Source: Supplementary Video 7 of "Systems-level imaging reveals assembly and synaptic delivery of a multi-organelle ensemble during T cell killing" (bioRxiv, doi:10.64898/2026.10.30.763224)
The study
The authors film mouse cytotoxic T lymphocytes (CTLs, OT-I) meeting and killing EL4 target cells loaded with OVA peptide, and ask how organelles and the contacts between them are arranged in space and time.

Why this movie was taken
To follow places where the endoplasmic reticulum (ER) lies close to the plasma membrane (PM). One representative CTL expresses MAPPER-GFP (green, labelled ER-PM contact sites; it accumulates where ER and PM are within about 25 nm, and does not report channel activity) and LifeAct-mApple (red, actin). Blue is not labelled in the frames; EL4 targets in this study carry a blue membrane-targeted protein, but whether all the blue belongs to the target is unsure. Live volumetric spinning-disk imaging at 37 °C, shown as a single 3D view after a title card. No drug treatment is mentioned. A scale bar (apparently 3 µm) is at bottom left and a clock at bottom right; the frame interval is not stated.

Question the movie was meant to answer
Where are the ER-PM contact reporter and actin in the CTL during its encounter with a target, and does either distribution change over time?

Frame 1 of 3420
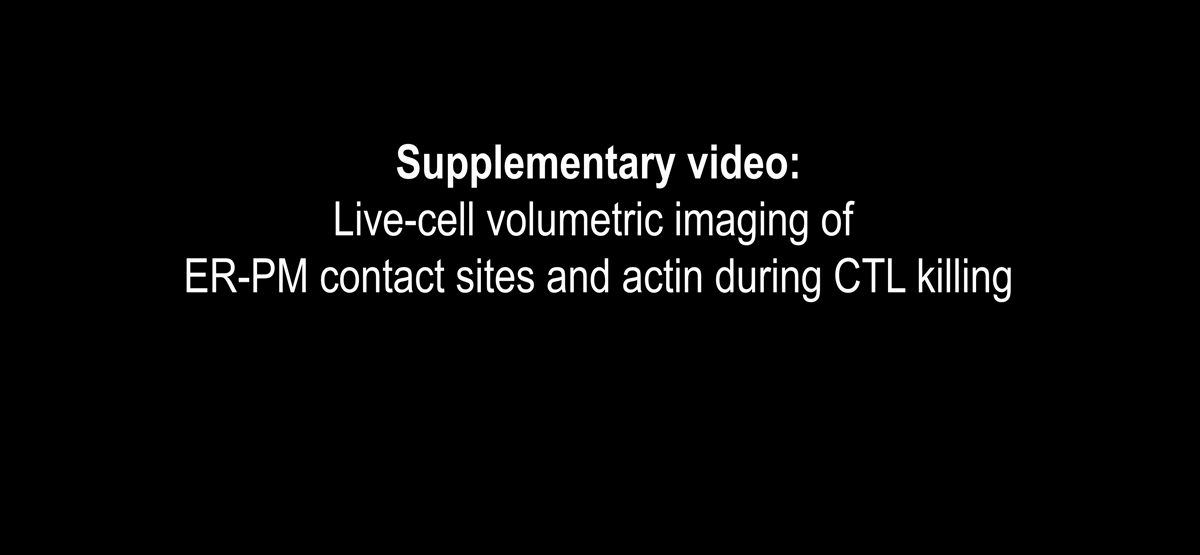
The system is a killer T cell meeting its prey: an OT-I CTL whose receptor recognises OVA peptide on the MHC class I of an EL4 target. In CTLs generally, recognition makes the cell flatten against the target and build an immune synapse. Actin first drives that spreading, then thins at the synapse centre, while the centrosome and lytic granules move up to deliver perforin and granzymes. Sustained killing also needs calcium: receptor signalling empties the ER store, and STIM proteins in the ER then reach across to open Orai channels in the plasma membrane. That happens only where the two membranes lie very close, so where the ER meets the surface could matter for where the cell can signal and exchange lipids.

MAPPER-GFP will report those close appositions, but not whether any channel there is open, and LifeAct-mApple will report filamentous actin. Together they ask whether contacts are spread around the CTL, gathered at the synapse or kept away from it, and whether dense cortical actin, which might hold the ER back, shifts in step.

No cell is visible yet: this frame is a title card announcing CTL killing, so the CTL's starting state, including whether it already touches a target, remains unknown.

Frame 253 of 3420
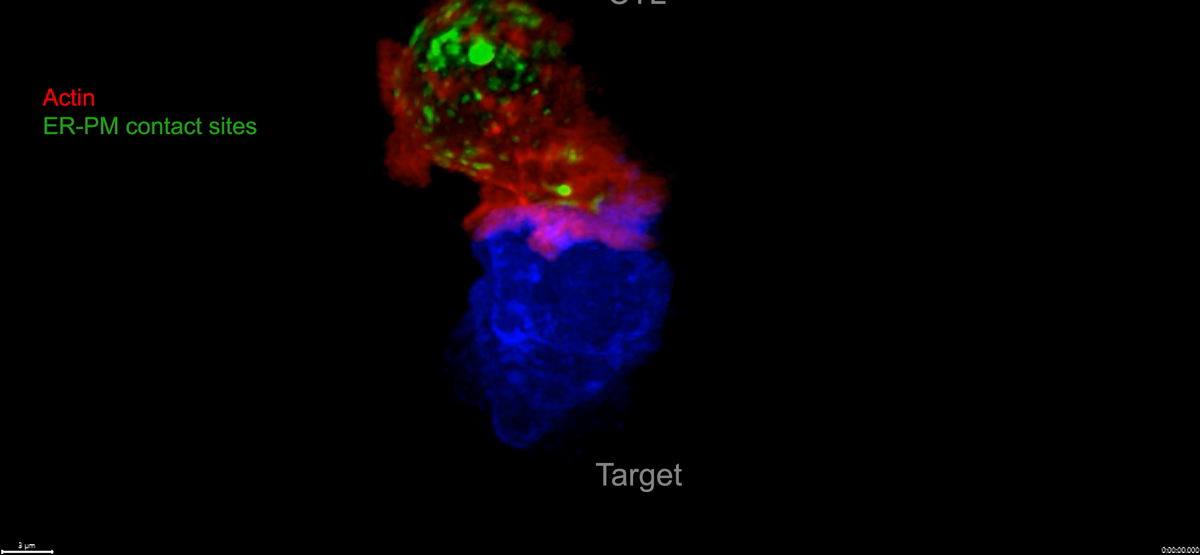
The CTL has already engaged its target when the clock reads zero, so recognition and first adhesion came earlier and this movie cannot show them. The CTL is polarised: a broad, LifeAct-rich front spreads over the EL4 cell, with ruffled edges, as expected when receptor and integrin signalling drive branched actin assembly. LifeAct and the target-side membrane signal overlap along the junction, which could mean interdigitating protrusions or simply one cell lying over the other in this 3D view.

MAPPER marks many separate puncta and short patches, mostly over the rounded cell body away from the target. Only a few sit near the junction, including one bright spot, so contacts are sparse there but not absent. Dense actin at the front probably keeps ER from the membrane, or the ER may simply not have extended into it yet. The largest bright body at the rear may be a reporter or ER accumulation rather than one contact.

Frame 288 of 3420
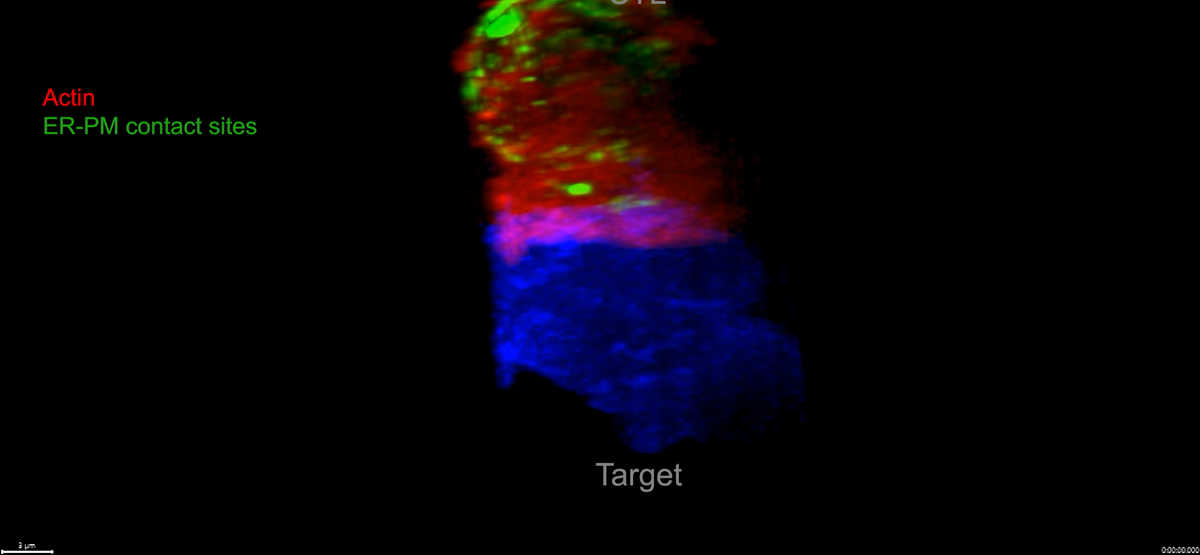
The CTL and its target are not changing here: the clock stays at zero while the 3D view turns, so the apparent broadening of both cells is the same moment seen from another side, partly stretched by poorer resolution in depth.

The new angle does show how the CTL is organised. The mixed LifeAct and target-membrane band survives the turn, which makes simple overlap of one cell in front of the other less likely and favours actin-rich CTL protrusions closely interlocked with the EL4 surface, though blur could still add to it. MAPPER puncta line the outline of the cell body, as expected for contacts under the plasma membrane, and the large bright body also lies near that edge. The bright spot near the synapse sits slightly behind the mixed band with a few fainter patches, so contacts remain sparse there from this side too. Whether they later enter or leave the synapse cannot yet be judged.

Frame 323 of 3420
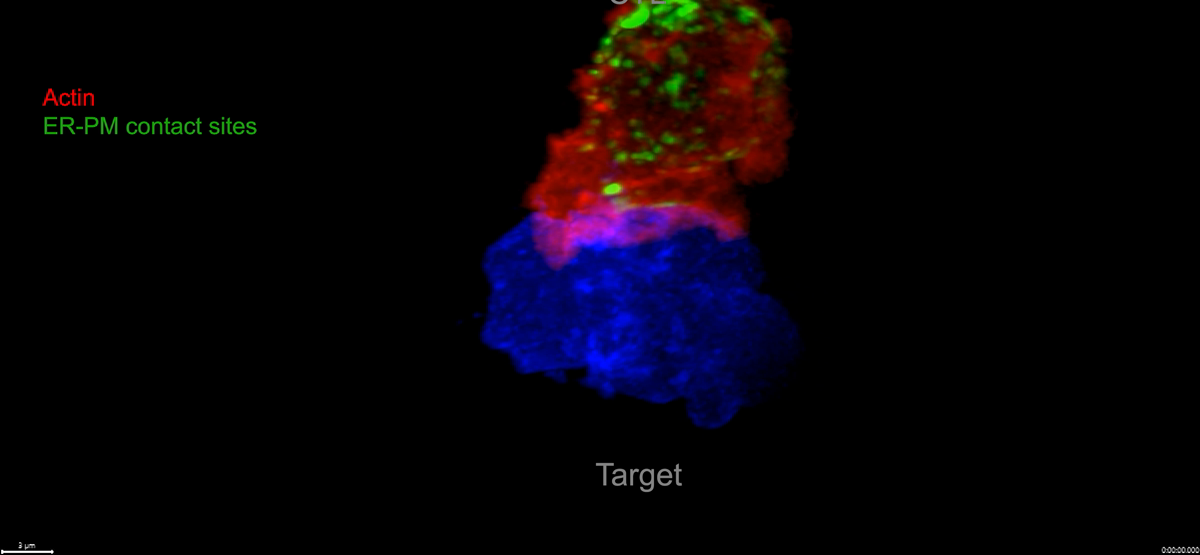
The CTL and its target are still frozen at time zero; the clock has not advanced, so the narrowing and tilting of both cells come from the turning view.

This angle separates two zones in the CTL more clearly. MAPPER puncta cover the rounded cell body and end in a curved row at its front. Beyond that row, a LifeAct-rich collar flares onto the EL4 cell with few contacts: the bright spot and a thin, faint streak just behind the mixed band. That sharp boundary fits cortical ER filling the body but scarcely entering the actin-rich front, though it cannot show whether actin excludes the ER or the ER simply has not reached there. The irregular patch over the middle of the body could be contacts on the near surface or reporter in deeper ER.

The mixed band persists, with a lobe overlapping the target at one edge, again favouring close interlocking. A faint target-channel trace behind it could be captured target membrane, but its origin is uncertain.

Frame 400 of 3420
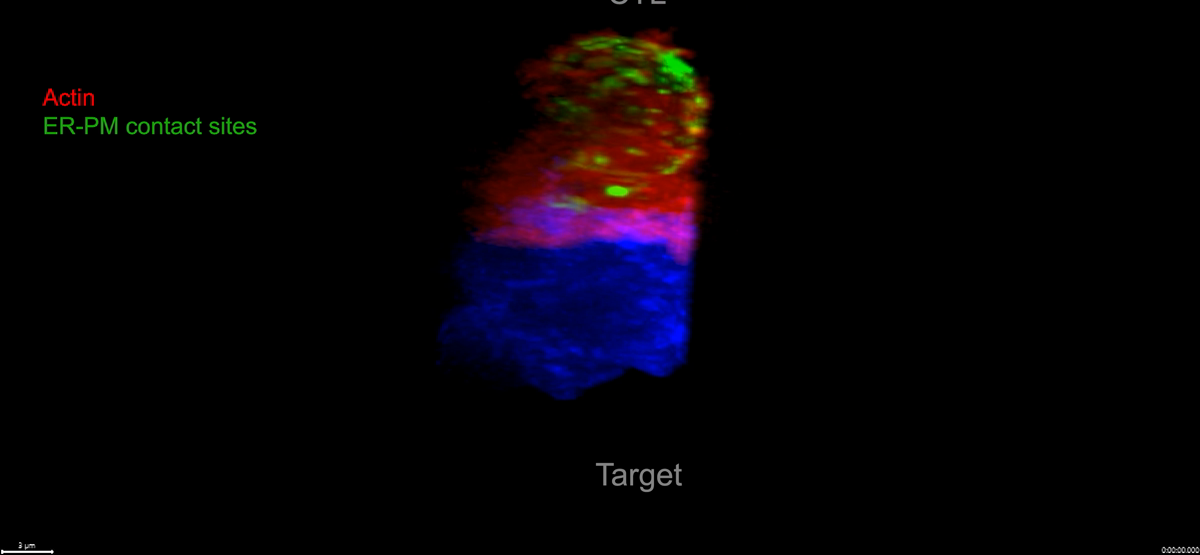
The CTL and its target are still held at time zero, so this interval shows how contacts are arranged in three dimensions, with no ER or actin remodelling. The irregular MAPPER patch that lay over the middle of the cell body swings to its outline as the view turns. It therefore sits near the surface, favouring peripheral contacts over deep ER. The large bright body also reaches the edge, so it too is cortical, though its size still suggests accumulated reporter.

The bright spot behaves differently. It stays well inside the outline of the actin-rich neck from both sides, roughly 1 µm behind the mixed band. My earlier treatment of it as a contact near the synapse now looks less secure: it may be reporter in internal ER, unless the membrane folds inward there.

Target-channel signal reaches back along one flank of the collar, perhaps target membrane drawn along the CTL, although blur in depth is strong here. The straight side shared by both cells is probably the glass or the edge of the imaged volume.

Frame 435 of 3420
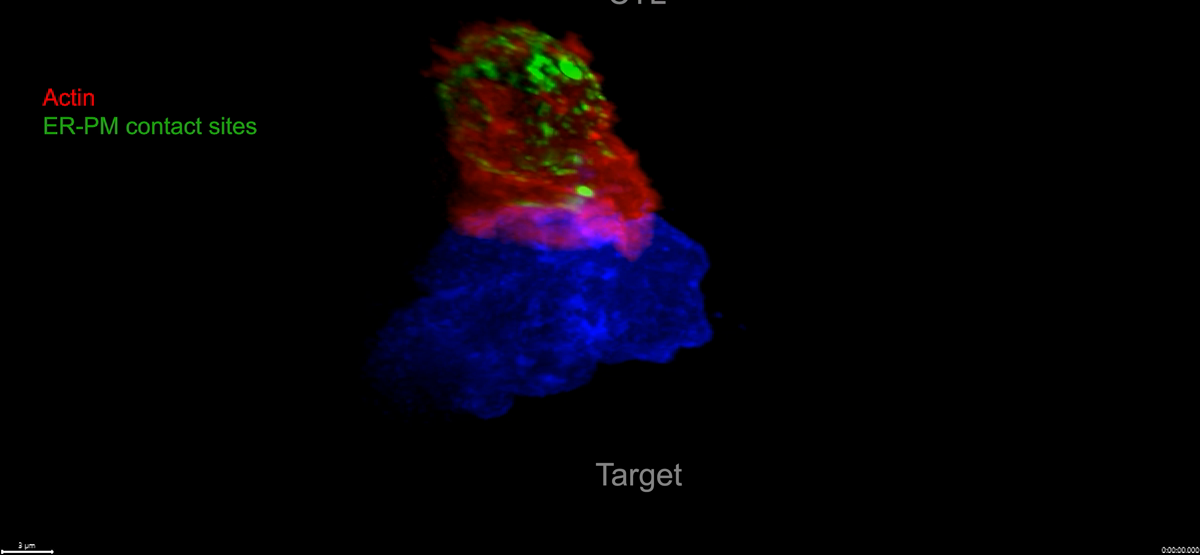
The CTL and its target remain at time zero, so neither contacts nor actin have remodelled; the turning view only exposes another face of the pair.

From here MAPPER looks graded as well as zoned. Large patches crowd the CTL's rear cap, smaller puncta run unevenly down the body, and a thin curved row marks the front limit, beyond which the LifeAct-rich collar is nearly bare apart from the bright spot and the faint streak. Cortical ER therefore seems most extensive at the pole opposite the synapse, although patch brightness also depends on local reporter amount. The bright spot has stayed well inside the outline through most of a full turn, so internal ER, or a deep membrane fold, is now likelier than a surface contact.

A LifeAct-rich tongue extends over one side of the EL4 cell, probably a lamellar protrusion gripping it. The faint target-channel signal behind the junction now falls over the middle of the collar. It lay near one outline in the first view and near the opposite outline half a turn later, as a strand on one flank should. It runs about 2 µm back from the target's own signal, so it is probably target membrane drawn along the CTL, though internalised or unrelated signal remains possible.

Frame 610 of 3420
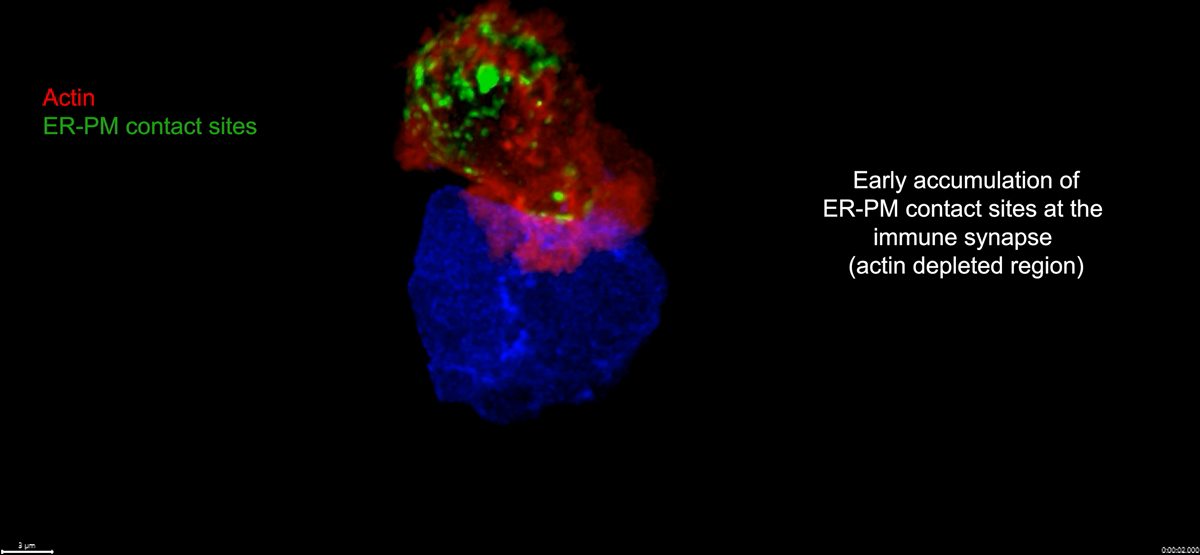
The CTL is now remodelling as time starts to advance: a short, bright MAPPER line forms at its front, just behind the mixed actin-target band, where only faint streaks lay before. This suggests that cortical ER has come close to the membrane at the synapse, or that reporter has gathered in existing contacts. Such sites could support calcium entry or lipid exchange, but MAPPER does not report either. The caption calls the region actin-depleted; from this side LifeAct still overlies it, so clearance cannot be confirmed. My idea that dense actin keeps contacts out of the front now holds only locally, if at all.

The bright spot stays just behind the new line as a separate structure, and the rear contacts remain abundant, so this is local gain without wholesale relocation. Meanwhile, LifeAct-rich lamellae spread further over the EL4 cell, whose shoulder rises beside the CTL. The clock reads 2 s, fast for such reshaping, so it may be counting time points.

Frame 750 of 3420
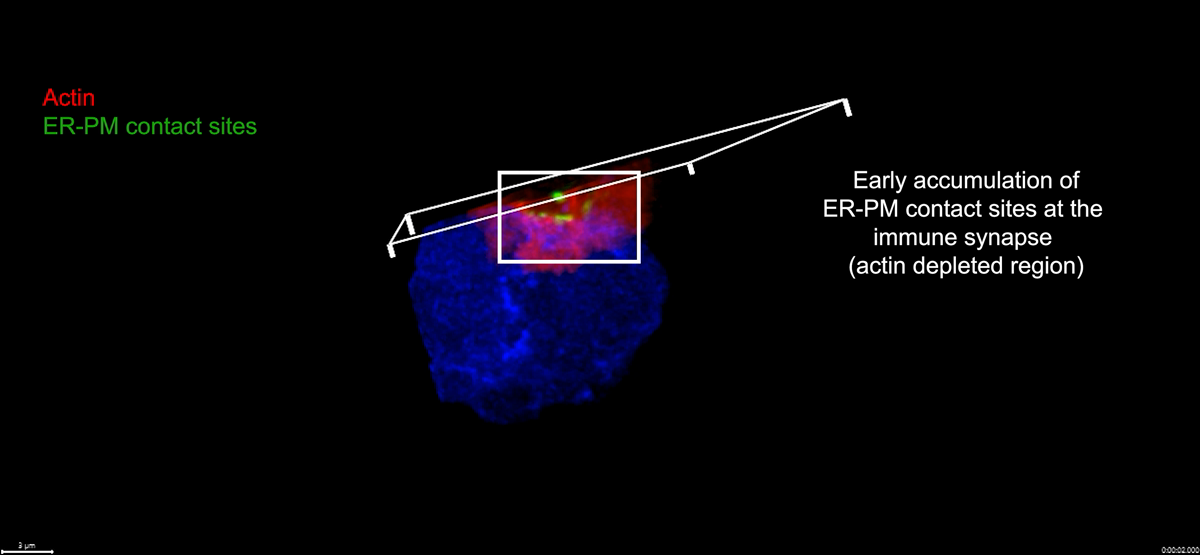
The CTL and its target are not changing: the clock stays at 2 s while a digital cut plane strips away the CTL's cell body from the rear, so the vanishing rear contacts and large bright body are not being lost or moving to the synapse.

The cut does clarify the new synaptic signal. The MAPPER line persists with the rear contacts removed, so it belongs to the CTL's front and is not rear reporter projected forward. It now reads as a shallow row with a short oblique patch at one flank, as if cortical ER met the membrane in several pieces along the curved interface. The bright spot also remains, at the cut edge a little over 1 µm behind the row, so it is probably internal ER or an inward fold.

LifeAct looks thinner around the spot and row, but much overlying actin was cut away and dense signal still flanks them. An actin-depleted centre is plausible; a view along the CTL-target axis would test it.

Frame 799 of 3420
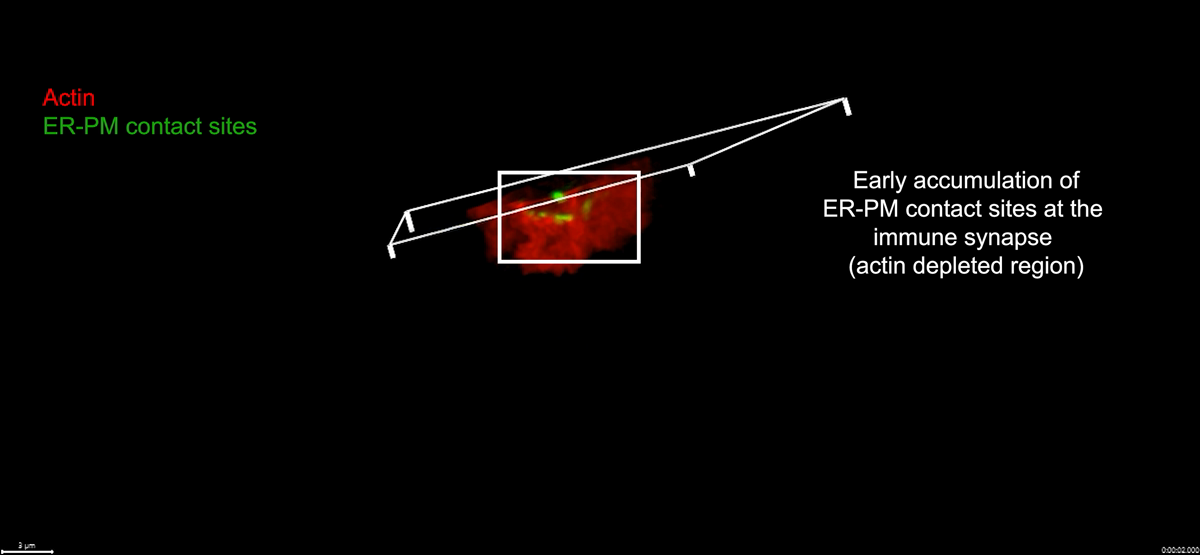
The CTL and its target are unchanged: the clock stays at 2 s and the target-membrane channel has been switched off, so the EL4 cell's disappearance is not killing or detachment.

Without the target signal, the CTL's actin front can be read on its own. LifeAct runs continuously from the collar into a broad, ragged lobe reaching roughly 3 µm past the MAPPER row, over where the target lay. That fits a branched-actin lamella wrapped around the target, with the contacts set back from its edge, probably at the concave synaptic membrane seen through it. I leaned too firmly on interlocking protrusions earlier, because a sheet draped over the EL4 cell would give much of the same mixed band.

LifeAct is patchy, dimmest around the bright spot behind the row, but still overlies the row itself. Central actin clearance therefore remains unproven from this side, since a surrounding lamella could hide it.

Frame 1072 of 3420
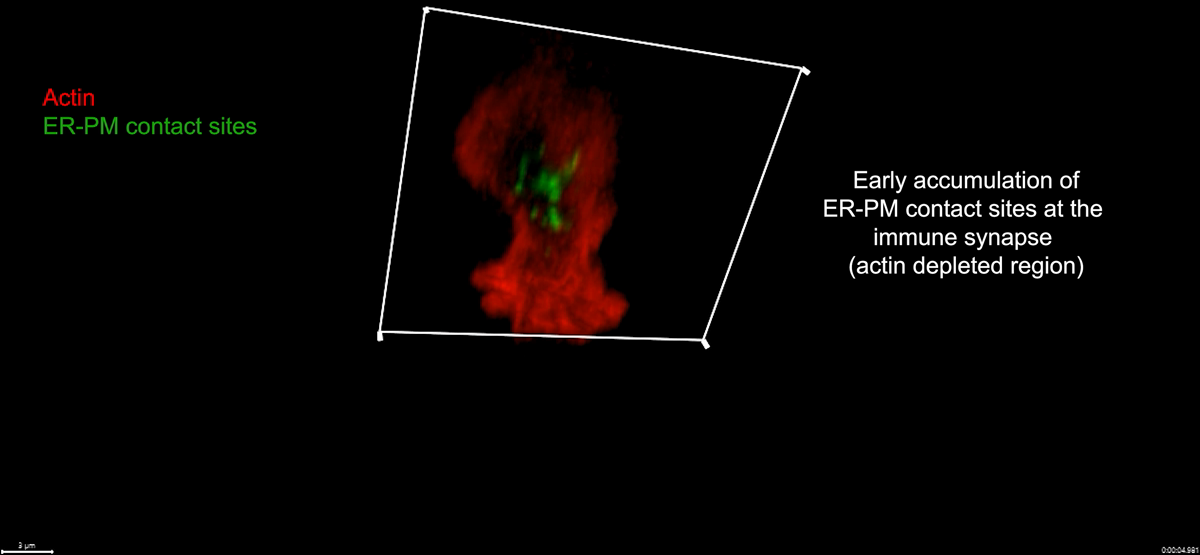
The CTL has an actin-poor synapse centre, and its synaptic ER-PM contacts lie there. Turning the same 2 s moment face-on shows MAPPER patches in an area where LifeAct is roughly a quarter of its level in the dense flanks, so the clearance I called unproven was already present, hidden from the side by the surrounding lamella. This fits dense actin keeping ER off the membrane and its loss granting access, but the order of the two is not visible. The brightest patch is not all contact: as the view turns, the deeper bright spot slides over the row and merges with it. The rear population is still hidden by the cut, so this view cannot say what share of all contacts is here.

As time then advances, separate patches give way to a branched central cluster and a smaller group towards the narrow neck. The actin-poor area lengthens between them while LifeAct-rich lobes spread at both ends. Cortical ER is probably extending or rearranging across the cleared membrane, though the fixed cut and deeper ER seen in projection could contribute.

The cell changes shape in jumps at whole clock values and holds between them, strengthening my suspicion that the clock counts time points rather than seconds.

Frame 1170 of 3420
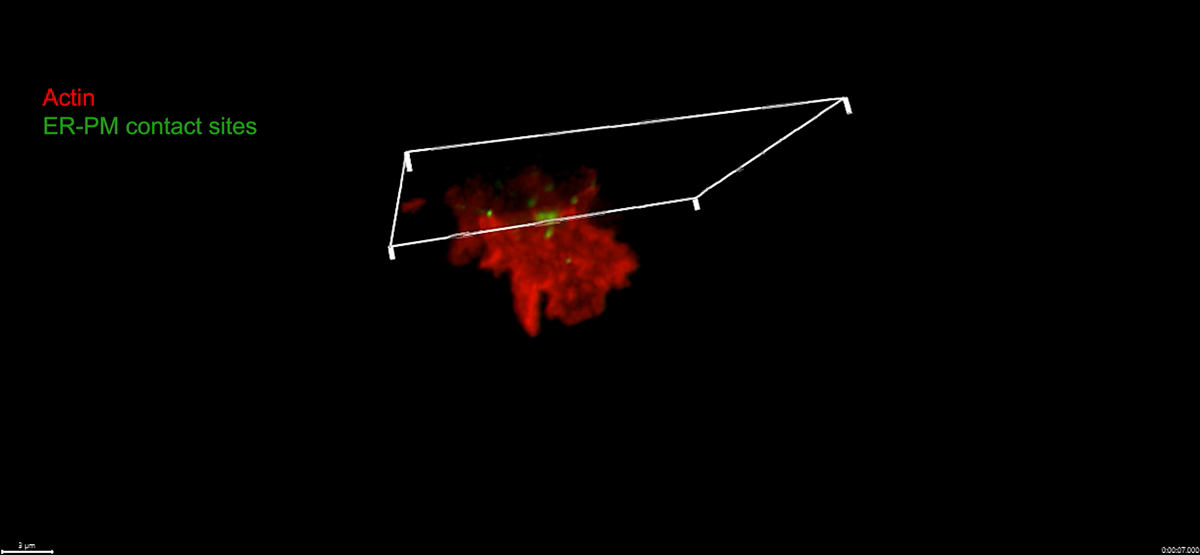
The CTL keeps its synaptic contacts gathered in the actin-poor centre while its actin front goes on reshaping. The branched MAPPER cluster draws into one dense streak, then a compact patch by clock value 7, and the smaller group towards the neck is no longer distinct. Cortical ER is probably being rearranged within the cleared area, perhaps by inward membrane flow, though new contacts replacing old ones would look similar. The cell body is still cut away, so this describes the front only.

Small MAPPER puncta also appear within the LifeAct-rich flanks and lobe. Dense actin therefore seems to limit contacts without excluding them, unless these puncta lie on another membrane in projection. The near lobe spreads and splits into blunt, finger-like protrusions, consistent with continued actin growth over the target.

At 7 the clock stops and the view tilts, so the later shortening of the synapse is not contraction. The central patch flattens edge-on, as expected if its contacts occupy a shallow layer at the synaptic membrane, although the cut plane limits how much depth is visible.

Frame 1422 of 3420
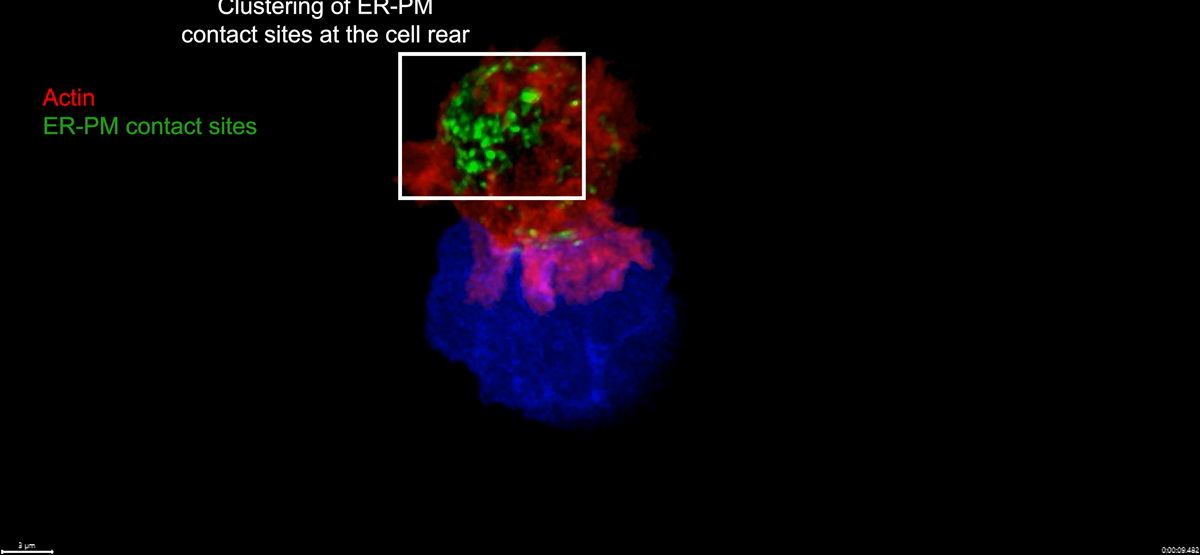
The CTL keeps two separate contact populations, a large cluster on one side of its rear body and a smaller one at the synapse. As the cut plane withdraws at clock value 7, the returning MAPPER puncta were merely hidden, so synaptic contacts have been added without emptying the rear. The rear cluster sits where LifeAct is thin, beside a LifeAct-rich protrusion with almost no contacts. That repeats the pattern at the synapse and fits cortical ER reaching the membrane most easily where actin is sparse, though what confines contacts to this side is unknown.

As the clock runs to about 9.5, rear puncta rearrange but the cluster stays put. The compact synaptic patch opens into a row of short streaks, so the compaction I described was not lasting. The near finger-like protrusion broadens, and a flank lamella extends further. With the target channel restored, these lobes lie over an EL4 cell that is still attached, with no clear sign of death.

